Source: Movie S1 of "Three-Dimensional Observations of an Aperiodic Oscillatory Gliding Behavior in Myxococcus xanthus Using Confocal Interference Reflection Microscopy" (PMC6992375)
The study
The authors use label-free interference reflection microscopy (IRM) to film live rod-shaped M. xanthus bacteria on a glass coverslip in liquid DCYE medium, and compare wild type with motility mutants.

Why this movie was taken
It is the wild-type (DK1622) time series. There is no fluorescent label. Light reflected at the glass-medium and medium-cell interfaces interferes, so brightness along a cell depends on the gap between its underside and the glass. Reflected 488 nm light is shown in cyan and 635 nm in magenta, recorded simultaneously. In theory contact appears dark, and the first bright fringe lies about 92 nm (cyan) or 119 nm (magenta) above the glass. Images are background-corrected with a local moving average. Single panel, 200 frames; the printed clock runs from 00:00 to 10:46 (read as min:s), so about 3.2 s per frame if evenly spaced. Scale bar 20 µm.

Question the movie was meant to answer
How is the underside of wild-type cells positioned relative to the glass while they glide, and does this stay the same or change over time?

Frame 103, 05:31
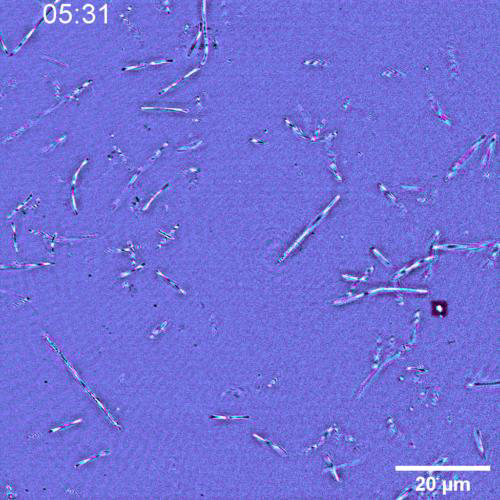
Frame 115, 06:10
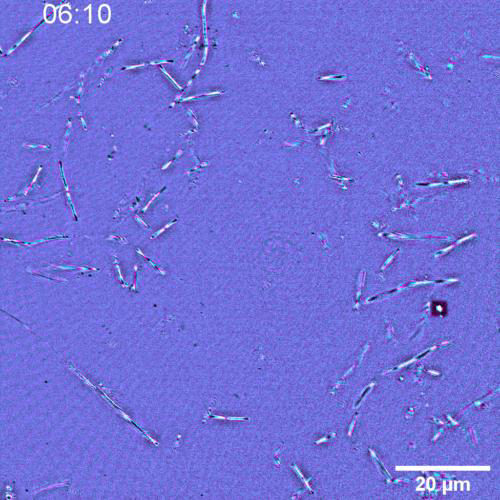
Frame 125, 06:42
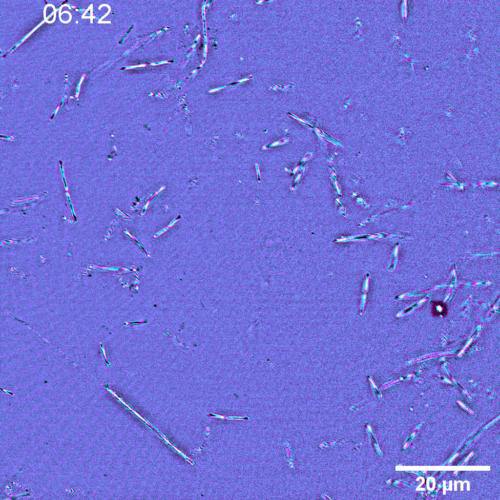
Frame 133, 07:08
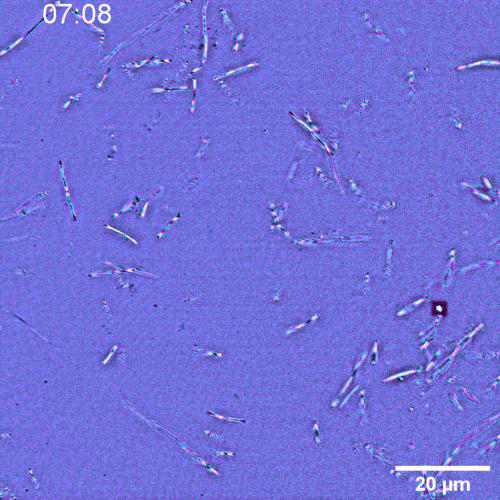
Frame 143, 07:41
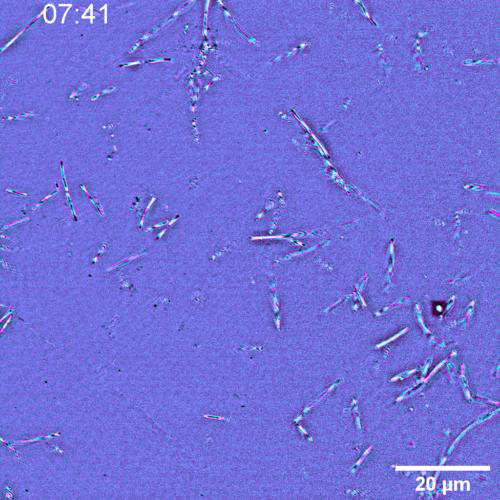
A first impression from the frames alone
A very thin thread trails a moving file, part of it fixed to the glass, and outlasts the file. Seen: from about 05:31 a line much thinner than a cell joins the file's rear to the field edge. It lengthens to at least about 22 µm as the file advances, its edge-side part stays still, and remnants remain after the file leaves the near-glass zone. Known: myxobacteria make outer-membrane tubes and slime trails. Inference: this may be a membrane tether drawn between separating cells or a laid slime strand. It appeared as a neighbour drew away from the file's rear, which favours a tether. A tether could keep a lifted file mechanically linked to the glass or to another cell.

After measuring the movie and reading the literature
A pullable thread trails one gliding bacterial file
In one event, a very thin thread behind a moving line of bacteria is bent around the tip of another cell, comes free and straightens, rests on the glass and then mostly peels off within about two minutes.

First, the limits. This is one thread in one movie. Nothing is labelled, so its material and cause are untested; its far end lies outside the field; and the one testable mutant movie (ΔaglQ) showed no similar thread in a weak search.

A long file of wild-type cells enters at the lower left and glides towards the lower right. A genuine thread lies behind it. It is absent from that path in the first 60 frames, appears at the rear from frame 96, earlier than first reported, and is dark in both colours, about 30 grey levels against at most 3.5 on control lines. Its apparent width is only the blur limit.

The most telling moment was missed by the first reader. In frames 99-104 the thread runs from the rear to the pole of a third cell. In frame 104 it bends there by about 54°; one frame later it is almost straight and clear of that pole. A trail lying on glass should not do this; a flexible filament under some tension would.

From frame 109 a 5-7 µm stretch near the edge turns dark and still, as expected for glass contact. Beyond it a bright fringe suggests a rise towards the file, though the colour order confirms this only roughly. The gap from the pad to the rear grows from 9.5 to 18.1 µm, but thread right up to the rear is measured only to frame 116 (about 12 µm free, 18 µm from the edge). Frames 117-122 fail that test (0 of 6), so the reader's 22 µm is a gap, not a proven thread length. The pad then shrinks to about 1 µm, regrows to 5.5 and shrinks again, while the left side brightens. Lasting specks then lie on or near the path, but new specks are common elsewhere, so they are weak evidence of torn-off material.

The observation therefore holds, with an earlier start and a shorter proven length. A tether is supported; a membrane tether is inference. The reader's idea that a departing neighbour drew it out is not supported: that cell more likely hooked a thread already there.

Nearest is PMC3721248: M. xanthus outer-membrane tubes appear as cells separate, live 4.2 ± 3 min, and tubes are left in slime trails. A life of about 2.3 min fits. New here is one label-free view of such a thread being bent, released and peeled from glass. The source text and Figs 3, 4, 5 and S3 do not show it. The decisive test is IRM with a membrane dye and labelled lectin at a faster frame rate.

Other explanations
1. Slime strand pulled off the glass: 0.25. For: M. xanthus lays slime; specks remain. Against: a laid trail should stay on its track, but this was bent over a cell, straightened and lifted; the source paper suspects slime is invisible in IRM. Untested: lectin. A mixed slime-membrane strand cannot be separated.
2. Very thin, lysed or lifted cell: 0.08. Against: lifted cells here are wider, double-edged bands; this is a blur-limited line with a sharp bend. For: width is unresolved.
3. Type IV pilus or bundle: 0.05. Against: about 18 µm long, and at a trailing end. Untested, as ΔpilA cells do not adhere.
4. Debris, DNA or medium fibre snagged by the file: 0.06. One event cannot exclude it.
5. Scratch, scan or background-correction artefact: below 0.01.

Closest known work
PMC3721248 (Ducret et al. 2013, eLife; passages opened) is nearest. Same: thin flexible threads appear as M. xanthus cells move apart, last minutes, rupture, and tubes and vesicles are left in slime trails. Left as new here, for one event: label-free view on glass in liquid; about 18 µm reach; bending over and release from a third cell; contact with glass that shrinks, regrows and shrinks.
PMC6992375 (source; opened): same movie, no thread described.
PMC7532143 (B. subtilis nanotubes from dying cells) and PMC6291091 (Wet-SEEC imaging): search abstracts only, not opened.

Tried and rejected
Pre-existing mark: rejected. Fixed-line kymograph: too narrow, as the thread shifts sideways. First line detector swamped by cells and fringes; second gave no output; third finds the known case but is capped and noisy. Automatic rear tracking noisy. Speck counts 28, 15, 11, 1 (WT, ΔaglQ, ΔpilA, double) not specific. Attachment score for frames 117-122 failed. Elastic stretch versus paying-out not separable.

